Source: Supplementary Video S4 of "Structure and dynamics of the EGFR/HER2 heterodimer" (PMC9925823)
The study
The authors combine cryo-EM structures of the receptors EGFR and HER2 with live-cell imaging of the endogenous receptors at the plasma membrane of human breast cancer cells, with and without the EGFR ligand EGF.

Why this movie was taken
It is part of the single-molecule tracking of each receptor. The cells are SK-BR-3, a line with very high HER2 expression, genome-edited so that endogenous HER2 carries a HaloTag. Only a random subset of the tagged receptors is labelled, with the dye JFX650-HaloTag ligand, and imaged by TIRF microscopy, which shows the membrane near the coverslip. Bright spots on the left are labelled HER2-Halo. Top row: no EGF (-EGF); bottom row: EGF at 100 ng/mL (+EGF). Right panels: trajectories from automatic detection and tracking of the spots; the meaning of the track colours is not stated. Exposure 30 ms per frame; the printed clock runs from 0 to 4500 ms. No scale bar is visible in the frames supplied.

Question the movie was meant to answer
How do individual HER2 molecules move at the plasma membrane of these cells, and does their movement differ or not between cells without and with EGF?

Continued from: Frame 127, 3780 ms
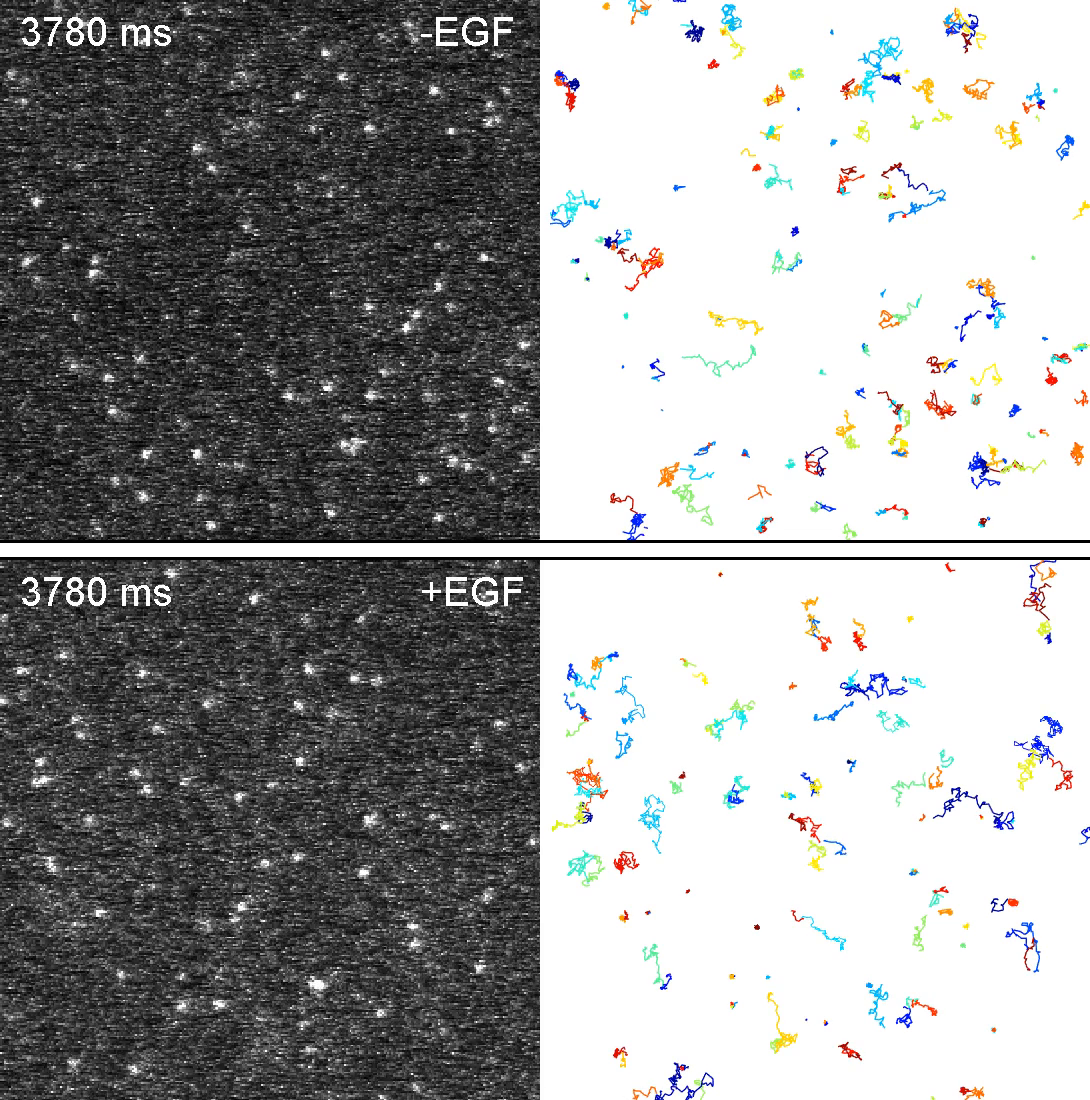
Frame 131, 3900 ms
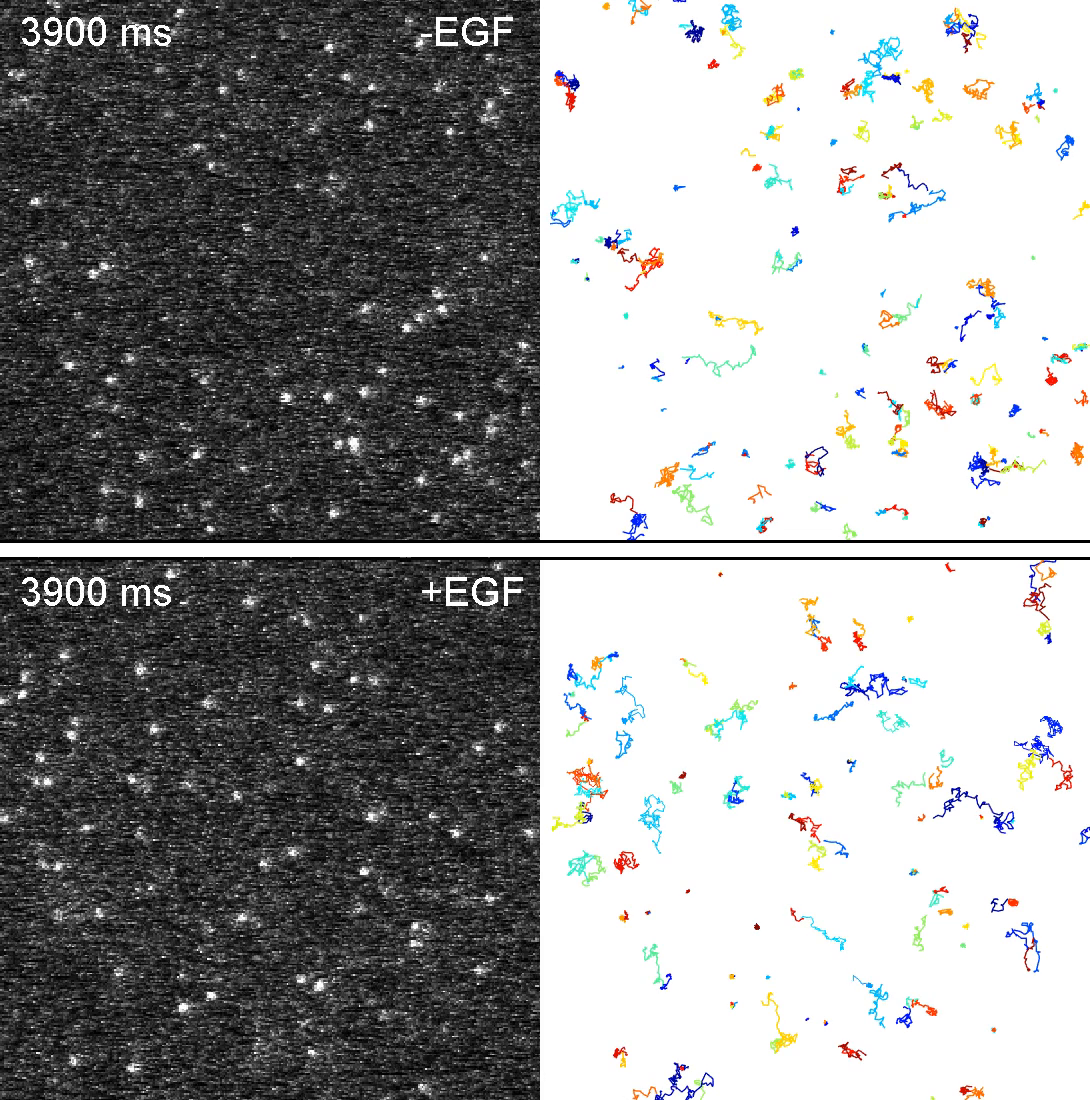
HER2 receptors in the low group of the EGF-treated cell part again, showing that their shared territory is not a rigid complex. Their compact signal lengthens, resolves into two neighbours by about 3840 ms, and stays resolved to the end. The track there now runs out beyond its earlier patch in the direction of one neighbour. One labelled receptor has stepped away while the other keeps the position it held before they met. The gap hardly grows after the split, and this site has split and rejoined before, so a brief excursion remains as likely as escape.

The untreated cell does much the same. Its low group settles into a bright spot with a dimmer neighbour. The vertical pair toward one side turns diagonal because one receptor swings around a partner that stays put, with little lasting change in their gap. That again looks like a held receptor with a mobile neighbour, here without EGF.

With EGF, the two dot-like neighbours near the side stay together, consistent with local restraint. Loosening and retention still occur in both cells, with no evident general slowing by EGF.

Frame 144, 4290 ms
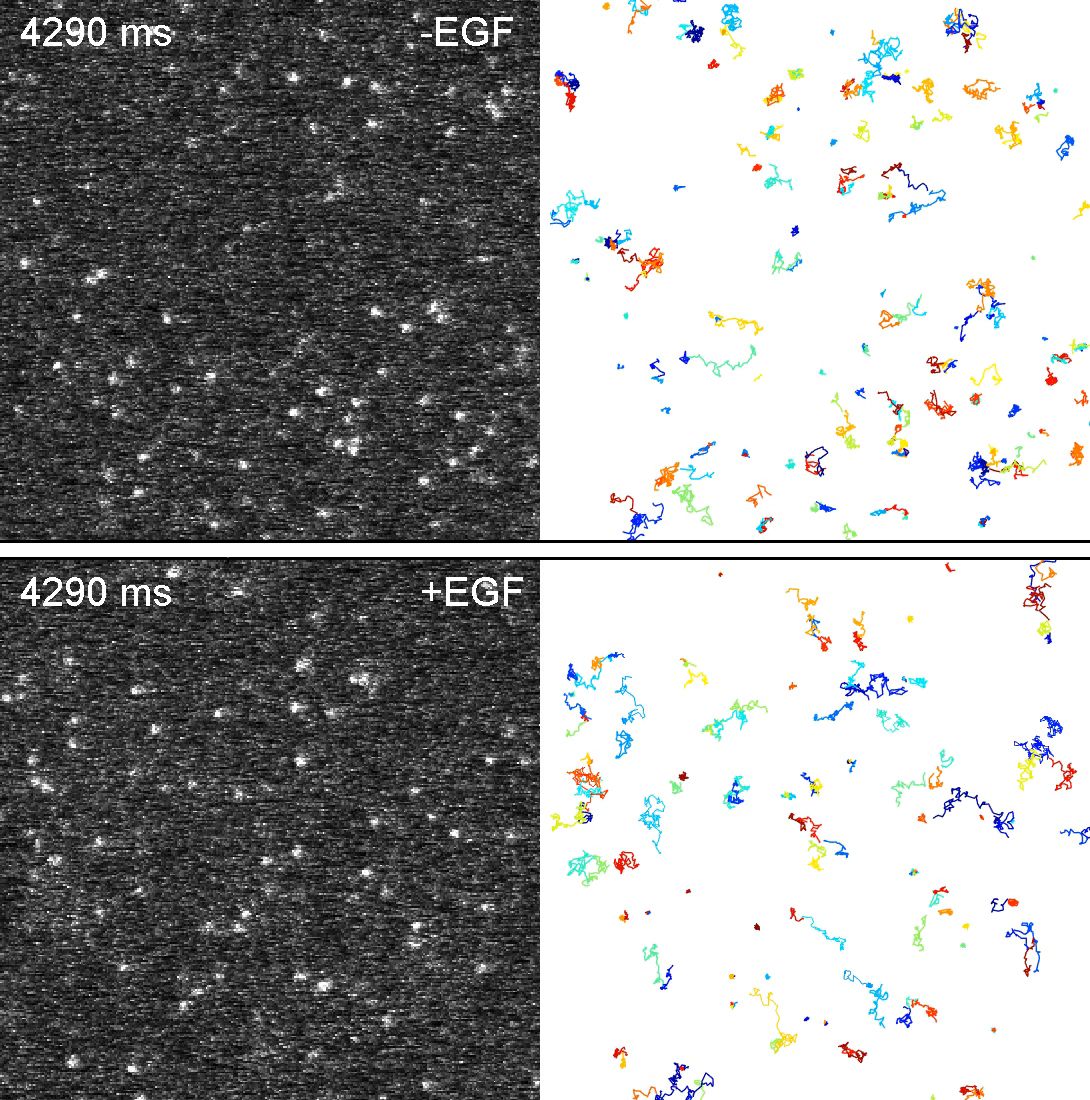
HER2 receptors that parted low in the EGF-treated cell stay apart, but their separation wavers. The departing receptor moves out to about one and a half times its 3900 ms gap by 4050 ms, drifts part of the way back by 4200 ms, and ends only modestly farther away than it began. It has not rejoined, yet a local excursion remains as likely as escape. The receptor that earlier left its knot also travels on without going back, strengthening the case for release. Its path carries it close to a receptor that has left only a dot-like track, so free diffusion is bringing mobile and held HER2 together.

Higher in that cell, the pair near the middle closes its gap again over about 200 ms and ends as one broad, uneven patch. These are the same two receptors that overlapped and resolved earlier, with one still in its old place, so this is a repeated approach by a neighbour that has not wandered off. The patch cannot show a dimer.

In the untreated cell, the low group repeatedly tightens and loosens but keeps its neighbourhood, so local retention needs no added ligand. Several paths lengthen in each cell, again with no evident general slowing by EGF.

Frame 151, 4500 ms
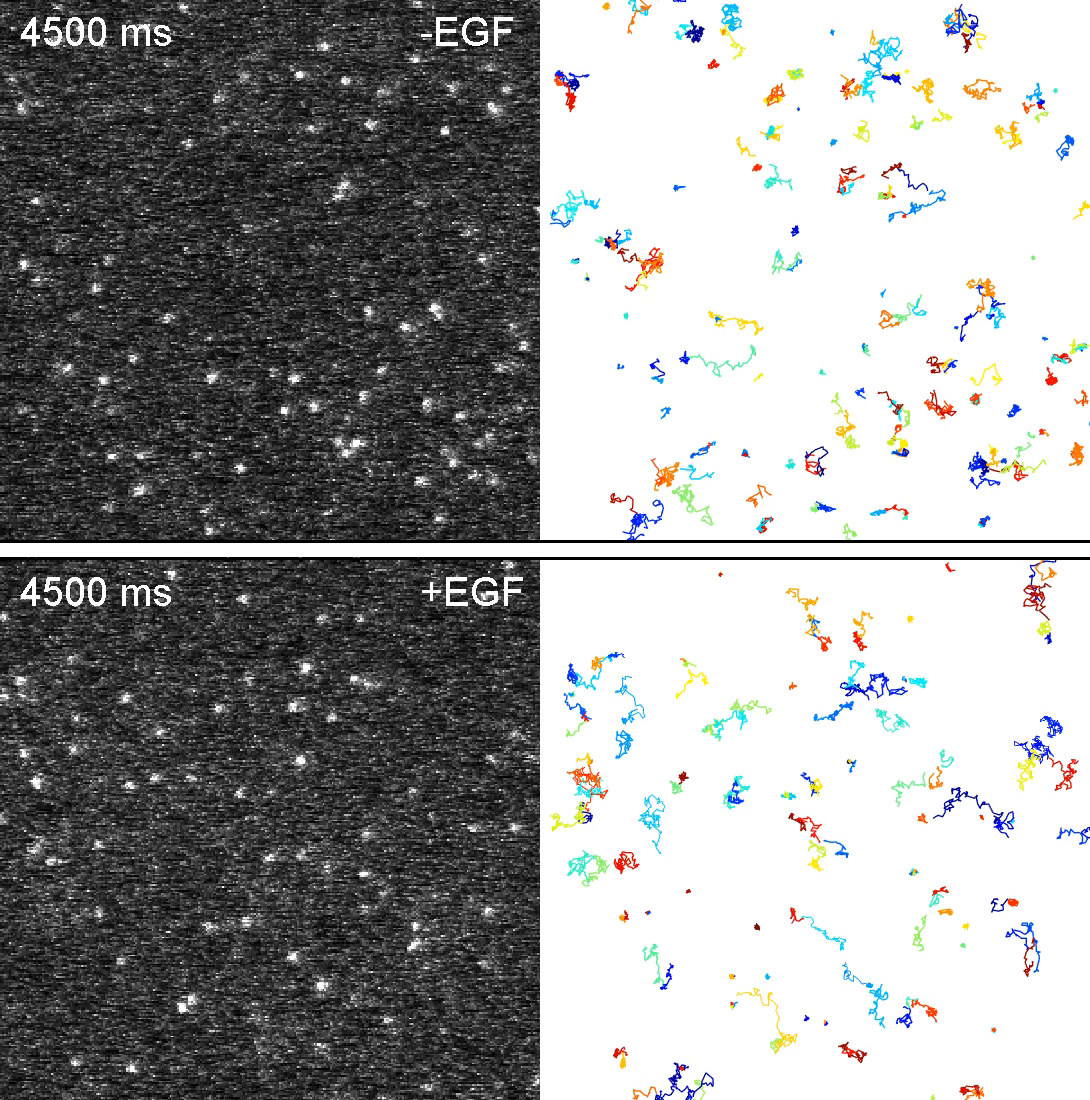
HER2 ends the recording still diffusing in both cells. With EGF, the receptor that parted from its neighbour low in the cell has widened its gap about 1.6-fold since 4290 ms and its track runs farther out, so escape now fits better than a brief excursion. The one that left its knot also travels on, coming beside the held receptor as two bright, barely resolved neighbours. Whether they bind or pass is not shown.

Without EGF, two close receptors near one side draw steadily apart over 210 ms, while two neighbouring spots right of centre draw into a compact one, so such encounters and partings need no added ligand.

Over 4.5 s, held and mobile HER2 coexist in both cells. Mean squared displacement over 600 ms differs by only about a tenth, slightly higher with EGF, and roughly a quarter of the tracked time is spent almost stationary in each, so EGF produces no clear general change. The number of visible receptors also stays steady, so bleaching does not explain this. The result is consistent with scarce EGFR engaging only a minority of HER2, or with heterodimers moving much like unpaired HER2. Because partners are unlabelled, one cell per condition cannot separate these or exclude a modest shift.

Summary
HER2 is a membrane-spanning kinase that diffuses laterally and signals after pairing. It has no known ligand, so EGF should reach it only through EGFR, which SK-BR-3 cells carry at roughly 25-fold lower density (PMC8623301). At 0 ms, sparsely labelled HER2 is scattered at similar density in both cells. By 570 ms, tracks already differ: some receptors wander while others stay in compact patches. By 1830 ms, longer paths sit beside dense knots with and without EGF, and this mixture lasts to 4500 ms. Receptors also meet and part, often as a mobile receptor beside a held one. Without EGF, two overlap near 1980 ms, part within about 210 ms and stay neighbours. With EGF, a mobile receptor reaches a stationary one at about 2490 ms, splits and rejoins, then leaves after about 3840 ms. Another EGF-treated receptor leaves its knot near 3390 ms. Actin barriers, pits or receptor assemblies probably hold HER2, but none is labelled. The number of visible receptors stays steady, so bleaching causes little net loss. Most dot-like tracks unchanged from 570 to 1140 ms still hold a spot and mark held receptors, while many later ones sit on empty sites and have simply ended.

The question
The movie answers for these two cells: HER2 moves much the same with and without EGF. Individual molecules range from nearly stationary, through locally confined, to wandering, and some change behaviour. Mean squared displacement over 600 ms is about a tenth higher with EGF, and the share of time spent nearly stationary is about 23% without and 28% with it; both differences lie within the scatter between tracks. The ligand can act in this cell type: in the paper's companion recording of EGFR in SK-BR-3, the same measure falls to about a third with EGF and the stationary share doubles from 23% to 46%. So HER2's unchanged motion probably reflects scarce EGFR engaging few HER2 molecules; heterodimers moving much like unpaired HER2, or very brief pairings, remain possible. In HeLa cells, by contrast, EGF raised immobile HER2 from 10.5% to 22.7% (PMC10198881). One cell per condition with unlabelled partners cannot exclude a small slowed fraction; many cells are needed.

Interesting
First, at least four sites without EGF and six with it stay occupied almost throughout, each by a spot that hardly moves. They could be pits or anchored receptors, but also dye stuck to the glass. I am confident of the sites, not the cause, and the difference in number is too small to credit to EGF. Dye-treated cells without HaloTag, and a clathrin marker, would test this.

Second, with EGF, a receptor leaves its knot near 3390 ms and reaches a stationary neighbour by 4500 ms. Held HER2 may be released and meet new partners. I am moderately sure of the release, though the tracker could have linked two molecules. Sparser labelling, and actin disruption to see whether knots shorten, would test it.

Third, several close pairs consist of one fixed receptor and one that moves around it, overlapping and separating repeatedly: three sites with EGF, and at least one without. At two of the EGF sites the neighbour stays nearby for more than two seconds. The held receptor may sit in a small compartment that also restrains its neighbour, or the two may form brief homodimers. I am fairly sure of the proximity, unsure of binding. Two-colour tracking compared with a non-dimerizing mutant would separate these.

